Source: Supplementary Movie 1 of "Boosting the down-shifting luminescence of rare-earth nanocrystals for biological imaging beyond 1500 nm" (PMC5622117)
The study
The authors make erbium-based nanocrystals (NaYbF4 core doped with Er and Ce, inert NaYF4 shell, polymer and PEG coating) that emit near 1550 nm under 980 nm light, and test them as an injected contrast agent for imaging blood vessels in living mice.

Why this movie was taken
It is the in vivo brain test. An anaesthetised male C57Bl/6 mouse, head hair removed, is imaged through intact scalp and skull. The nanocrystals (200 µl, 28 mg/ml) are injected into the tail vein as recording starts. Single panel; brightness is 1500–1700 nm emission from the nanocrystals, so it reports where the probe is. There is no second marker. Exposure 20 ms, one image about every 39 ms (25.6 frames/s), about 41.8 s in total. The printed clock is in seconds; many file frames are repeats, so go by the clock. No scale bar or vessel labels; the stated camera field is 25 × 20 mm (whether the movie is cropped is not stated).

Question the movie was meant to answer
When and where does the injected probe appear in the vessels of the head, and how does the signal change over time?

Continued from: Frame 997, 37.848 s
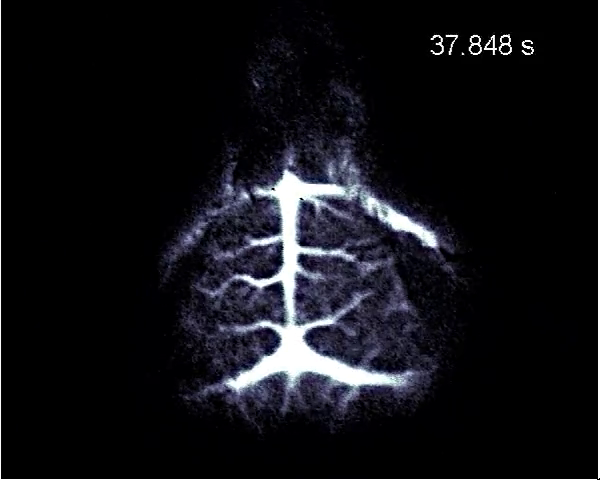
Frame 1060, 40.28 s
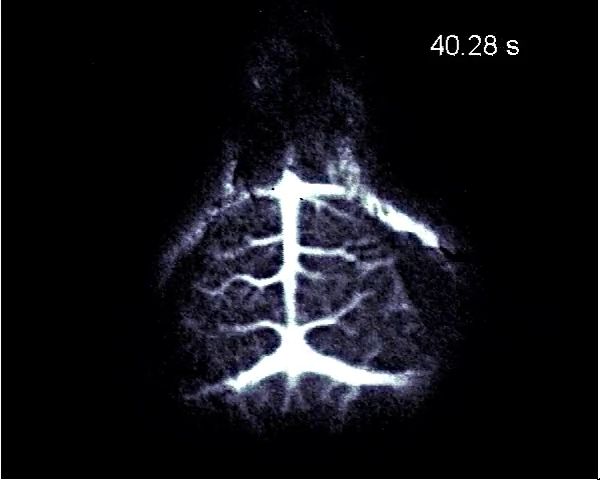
Probe signal keeps rising slowly while the mouse's head stays almost still. From 38 to 40.28 s the midline sinus, tributaries, confluence and transverse sinuses hold their positions to well under 0.1 mm if the field is uncropped. In that time the cortical haze brightens by nearly a tenth and the tributaries by a few per cent, so the increase again does not depend on head movement.

Veins and haze rise together, which fits more probe in shared plasma or more blood in small vessels. A change in illumination or display remains possible. Leakage would be expected to raise the haze relative to the veins, and this could be tested only with a linear display and unsaturated sinuses.

No jerk is seen in the 2.7 s since the last one, which is compatible with the slow rhythm of the past several seconds.

The forked rostral tributary shows no lasting change in clarity, so there is no sign of vessels filling or emptying one after another.

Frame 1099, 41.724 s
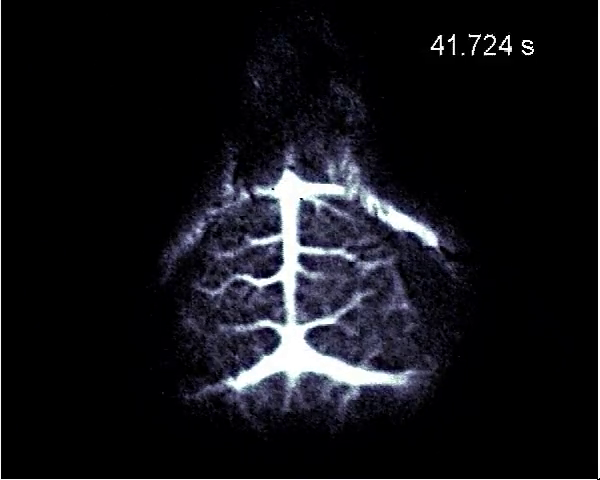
The head's veins end the recording still gaining signal, with no washout. From 40.28 to 41.724 s the cortical haze brightens by a further 5 per cent or so, while the tributaries change little and the main sinuses are saturated. One more probable breath moves the whole head at 40.36 s, by under 0.1 mm each way if the field is uncropped, about 2.8 s after the last; otherwise the head is still.

Since the surge ended near 4.9 s, the contrast of unsaturated cortical veins above the neighbouring cortex has more than doubled, and the haze has brightened with it. The probe level therefore never clearly settled. Continued delivery from the injection site is the likeliest cause, with blood volume, lighting or camera response as alternatives.

A blood volume of about 2 ml and a cardiac output between about 9 ml per minute, as measured in one anaesthetised preparation (PMC8891648), and 20 ml per minute give a mean circulation of about 6 to 14 s. The 39 s since arrival thus span only about three to six circulations, enough for mixing of an early bolus but short for liver and spleen clearance.

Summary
Injected nanocrystals travel from tail vein through heart, lungs and brain capillaries, then drain through cortical veins into the probable sagittal and transverse sinuses. The head stays dark for about 2.8 s. Probe appears at the caudal confluence near 2.9 s, surges until about 4.9 s, and then keeps rising slowly, with brief pauses, to the end. From 4.9 to 41.724 s the contrast of unsaturated cortical veins above neighbouring cortex rises about 2.3-fold, and the cortical haze brightens with it. The largest sinuses look like a plateau only because they saturate the display. There is no washout. Prolonged delivery of probe, added to recirculation, is the likeliest cause.

The whole head makes 17 brief two-way jerks, about 1.4 s apart at first and about 2.8 to 3.3 s apart at the end. They are probably slow breaths, falling from about 40 to 20 per minute. Separate posture shifts occur near 10.5, 23.5 and 30 to 31.5 s; the last is the largest and only partly recoils. The head ends roughly 0.8 mm caudal of its starting position if the field is uncropped.

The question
The movie answers it partly. Probe is first detectable near 2.9 s at the confluence and transverse sinuses, and by 3.04 s in the rostral midline sinus and one rostral cross-vessel, probably a rostral rhinal vein (PMC10944460). The confluence, rostral sinus and main tributaries reach half their 6.6 s level by about 3.5 to 3.7 s; the caudal midline sinus and the brighter probable orbital vein take until about 4 s. After the surge the signal climbs without a clear second wave.

Where the signal lies is clear for superficial vessels, but their names rest on anatomy alone. Exact transit time is not established, because the injection's duration and delivery are not recorded. Arterial arrival and flow direction are unresolved, and saturation, a dark cut-off in the display and head movement prevent concentration from being read directly.

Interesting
1. Signal never settles. It rises even while the head is still: between 34.9 and 37.2 s the haze gains about a sixth. Head movement into stronger light explains some steps, especially around the slide at 30 to 32 s, but not these. Continued injection, more cerebral blood volume, light-source drift or leakage are alternatives. Veins and haze rise together, so leakage is not required. I am confident of the rise, not its cause. A timed injection pump, an unsaturated linear recording with a reference standard, a co-injected plasma dye and tissue checked after perfusion would separate these.

2. The jerks form a slowing rhythm. Mice under ketamine and xylazine typically breathe about 135 times per minute (PMC10911610), so rates of 40 falling to 20 suggest deep respiratory depression, if these are breaths. The rhythm is clear; the respiratory cause is likely but unproven. Slow breathing could raise carbon dioxide, dilate brain vessels and add to the signal, which is a guess. Recording respiration, ECG and expired carbon dioxide alongside imaging would test both.

3. The caudal midline sinus and one probable orbital vein fill later than the confluence and rostral sinus, and one orbital vein stays brighter than its partner. Later filling may reflect slower tissue beds or divided drainage toward the two ends of the sinus; the asymmetry may be real or due to tilt and depth. Faster imaging with a short bolus, repeated with the head rotated, would test this.

